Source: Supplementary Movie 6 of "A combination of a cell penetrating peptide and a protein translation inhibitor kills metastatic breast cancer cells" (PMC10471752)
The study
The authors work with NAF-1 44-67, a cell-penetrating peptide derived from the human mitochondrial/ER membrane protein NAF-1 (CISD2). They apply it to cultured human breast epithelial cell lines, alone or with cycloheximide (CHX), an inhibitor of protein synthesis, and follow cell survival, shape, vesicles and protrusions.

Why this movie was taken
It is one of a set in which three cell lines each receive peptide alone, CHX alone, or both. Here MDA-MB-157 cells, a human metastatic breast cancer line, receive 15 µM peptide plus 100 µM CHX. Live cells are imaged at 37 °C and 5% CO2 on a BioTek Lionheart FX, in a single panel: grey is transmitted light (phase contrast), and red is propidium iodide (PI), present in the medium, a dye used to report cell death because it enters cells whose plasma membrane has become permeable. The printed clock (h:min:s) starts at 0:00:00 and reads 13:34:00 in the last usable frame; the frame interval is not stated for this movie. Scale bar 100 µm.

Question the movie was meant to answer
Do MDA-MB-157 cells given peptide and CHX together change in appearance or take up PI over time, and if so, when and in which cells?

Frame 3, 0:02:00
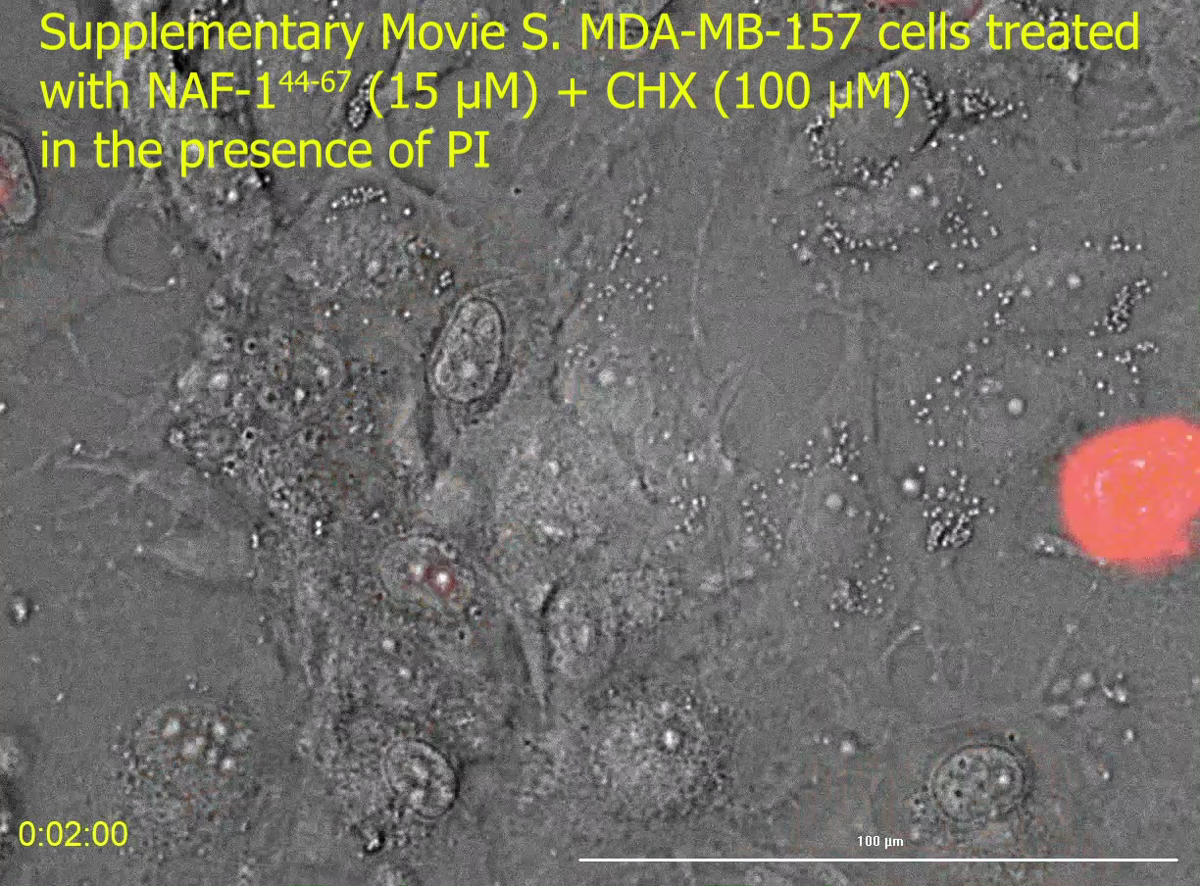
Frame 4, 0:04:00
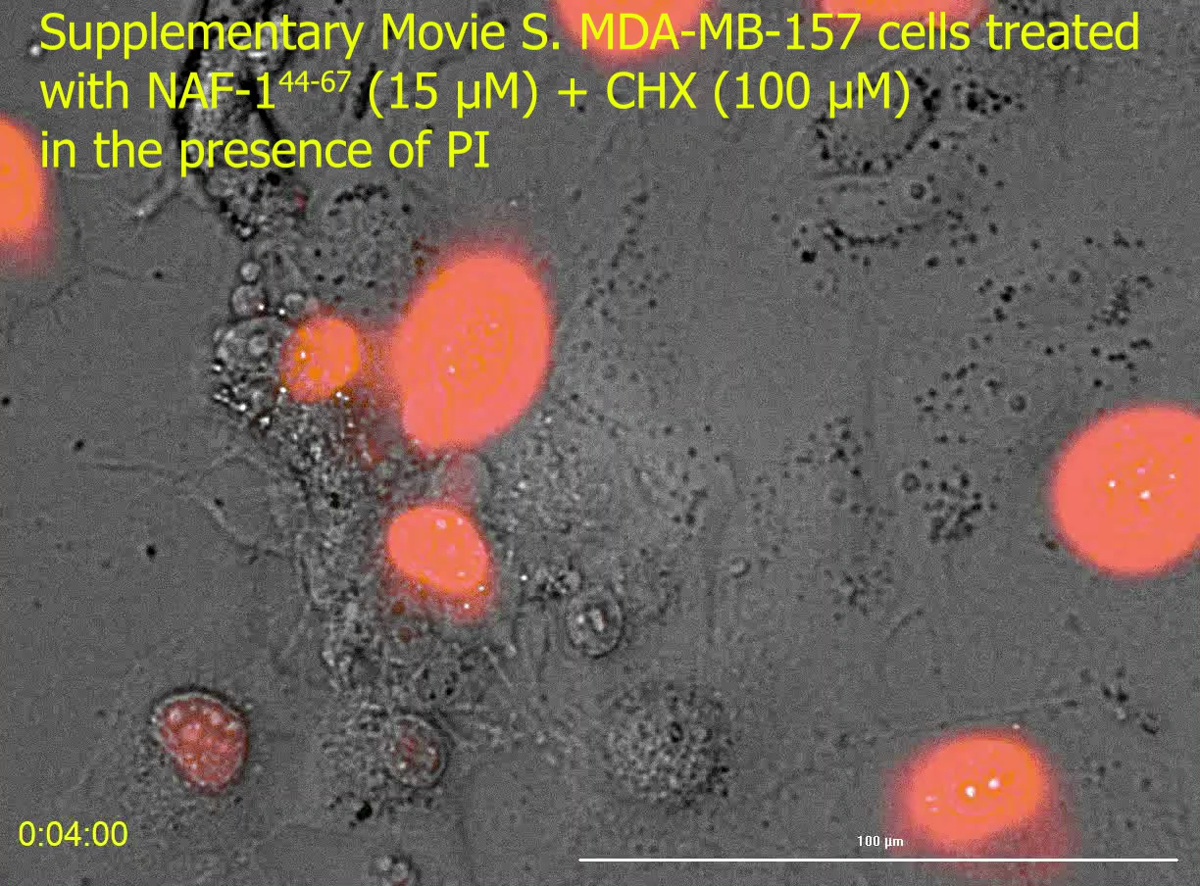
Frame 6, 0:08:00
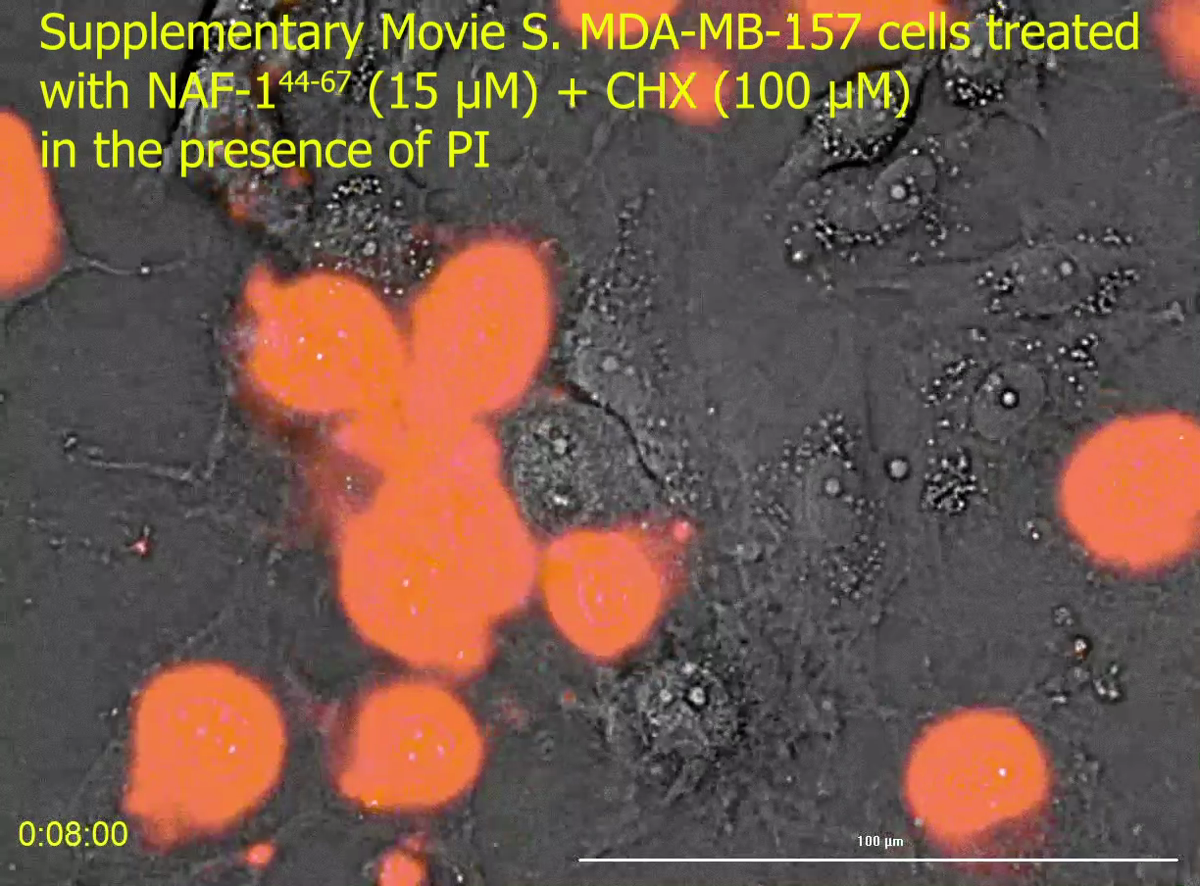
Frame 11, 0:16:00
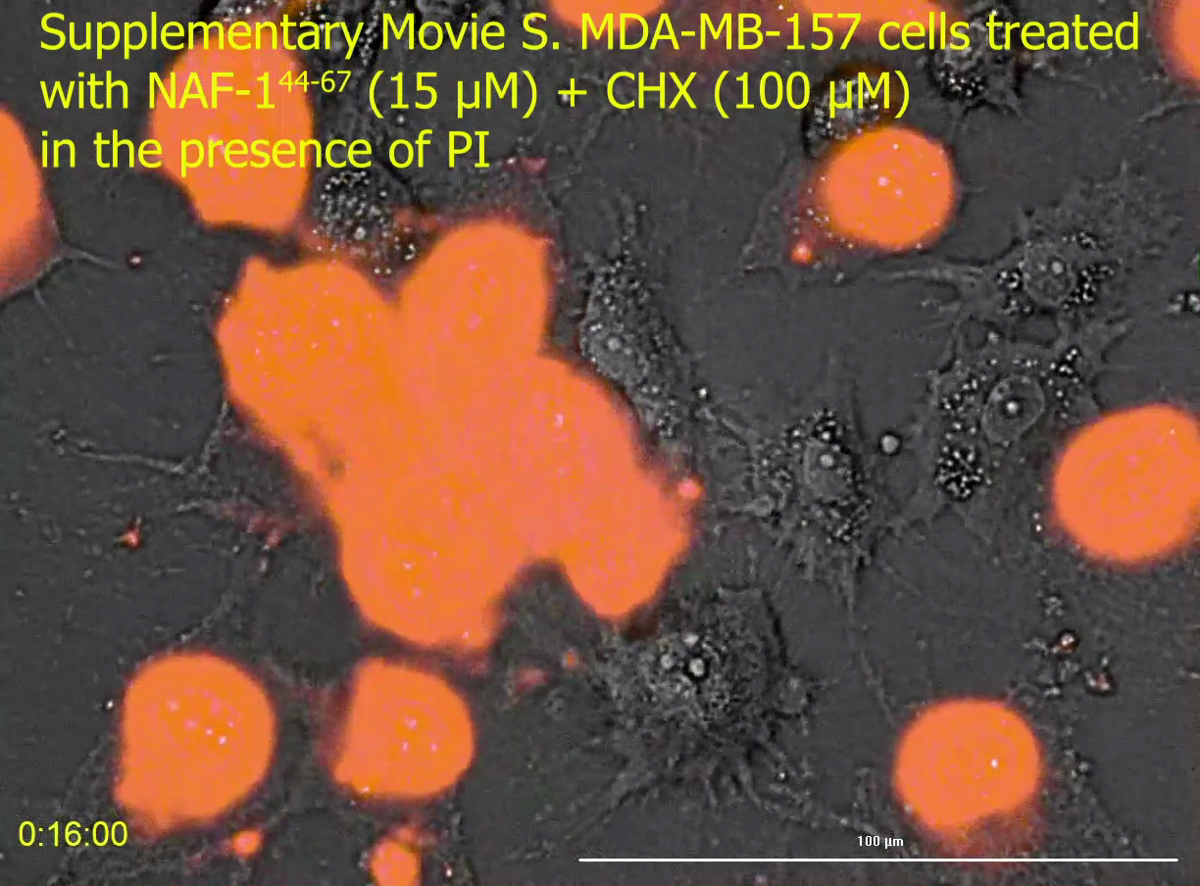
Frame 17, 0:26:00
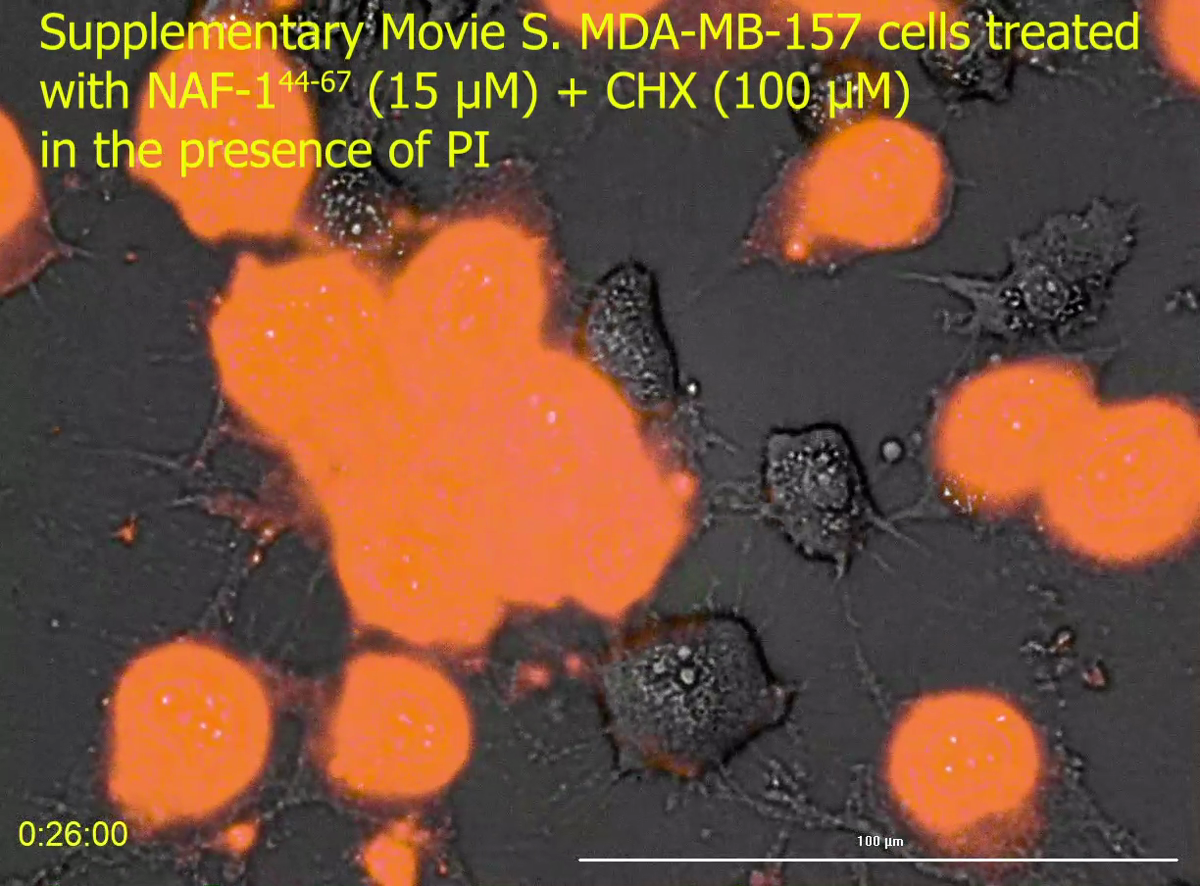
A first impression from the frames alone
Membrane failure comes in two clusters, with a lull between them. Seen: most cells fill with PI between 0:02 and 0:24. Only one clear new filling (0:38) follows until 0:46. Then about five separated cells open between 0:46 and 0:56, and the central cell opens at 1:04. Late cells contract first, whereas early cells mostly open while still spread. Inference: there may be two routes, such as direct peptide damage in sensitive cells and a slower route in the rest (repair or ATP exhaustion, or loss of short-lived protective proteins under CHX). Cycloheximide is known to deplete some survival proteins within tens of minutes, which suits a second cluster but does not prove it. The cell number is small, so a broad distribution with a chance gap is also possible.

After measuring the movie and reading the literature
Treated cancer cells burst early or late
In one field of about 25 breast cancer cells given a peptide and a protein-synthesis blocker together, 16 became dye-permeable within 14 minutes, only one in the next 22 minutes, and the other eight between 38 and 64 minutes, but one small field cannot show whether these are two kinds of death or a spread of individual delays.

What cannot be tested comes first: there is one field of this condition, no replicate, and no marker of death route. Mechanism is therefore undecided.

MDA-MB-157 breast cancer cells resist the NAF-1 peptide, but die when cycloheximide (CHX) is added with it. The first reader saw membrane failure come in two clusters with a lull, and wondered whether two routes exist.

I timed PI entry for 25 cells from nuclear red signal, skipping repeated frames. Sixteen open by 14 min, one at 22 min and eight between 38 and 64 min. Most fill within one or two 2-min steps, and the background is stable through the quiet period, so the pause is real in this field. It is shorter than reported: one top-edge cell opens at 42 min, inside the claimed lull. Nor is it surely silent: 3 of 6 scoreable late cells gain weak red before filling, 3 do not, and haze from bright neighbours may explain it.

Is the pause more than chance? Borderline. Single smooth distributions give so empty a window with p 0.03-0.06, and unimodality tests 0.03-0.05. Mixture fits on an earlier 20-cell list favour two or three components, while KS rejects no single one. The window was chosen after it was seen, and clumped neighbours are not independent.

Other movies do not show the same timing (0 of 2 with mass killing). MDA-MB-231 cells given both drugs have a few early openings, a main step at 30-40 min and later irregular steps; with peptide alone they start after about two hours. This is another cell line, measured by area, so it only weakly suggests that pauses are common. With peptide alone, the 157 field stays dark to 0:34 and has one red cell by about 0:49. That argues against an early burst caused by peptide alone, although fields are unmatched. CHX alone shows no new wave by eye, but roughly 6-8 nuclei are already PI-positive at clock 0. MCF-10A cells given both mostly stay dark.

Five of five scoreable late cells retract before filling. But dark cells begin retracting together, including the 22-min one, and a cell filled at 4 min has had no time to contract. This fits one insult with variable delay (about 60%) as well as two states (about 30%).

The paper reports the killing, not its single-cell timing. Fig. 6C rises to about half by 30 min, then more slowly to 3 h; its sampling cannot resolve the pause. The nearest other paper opened, on toxin-pore repair, makes a survivable leak plausible but has no such timing. What is new is one field's opening times.

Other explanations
1. Two genuine kinetic states (fast lysis; delayed failure after shrinkage, repair or ATP exhaustion): about 30%. For: 16/1/8 split, mixture BIC, p 0.02-0.06. Against: one field, tests chosen after seeing the gap, a cell at 42 min, no marker of route.
2. Early = peptide alone, late = CHX-dependent: about 3%. Against: in S4 red area stays at 0.1% through 0:34 and first rises at frames 11-13, with one red cell by about 0:49, whereas 17/25 cells here are open by 22 min. Caveats: cells in S4 were not counted, fields are unmatched, and Methods passages read do not give the CHX pre-incubation.
3. Contagion or clump geometry: about 5%. For: several 4-min cells share a clump. Against: remote cells (right edge, lower right, left edge) open at 2-4 min, and clump neighbours open at 14, 48 and 56 min. No spatial statistic was run.
4. Display or focus artefact: about 2%. Focus shifts in frames 3-6 and grey background runs 131-60-157, so first-burst times may be off by a step; the background is stable (60-68) over 24-46 min.

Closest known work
Nearest: PMC10471752 (source, opened): same treatment and bulk PI curve; what is left as new is only the per-cell opening times in one field (16/1/8).
PMC6024578 (opened at search passages): repair after pore-forming toxins; seconds to minutes for large pores, and a toxin fragment whose permeabilization reverts in about 30 min. Same: a survivable leak is plausible. Differs: protein toxins, no CHX or NAF-1 peptide, no two-cluster timing in the passages read.
Not opened, abstract openings only: PMC13628624 (single-cell permeabilization timing in bacteria under photodynamic treatment), PMC9604715 (simulation of the same peptide in membranes), PMC9138867 and PMC4104761 (lytic anticancer peptides).
Four literature searches, titles and abstracts only; none showed this exact pattern.

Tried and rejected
Pixel-area onset histogram: blurred by blooming and halo growth, not used as a cell count. A 20-cell list made the gap look longer; adding edge and caption cells shortened it; mixture fits were not rerun on 25. Display artefact as cause of the lull: rejected. Same cluster times in S12 and S10: not found. Contraction was judged by eye, not segmented. No spatial-clustering test. S5 red area not measured.

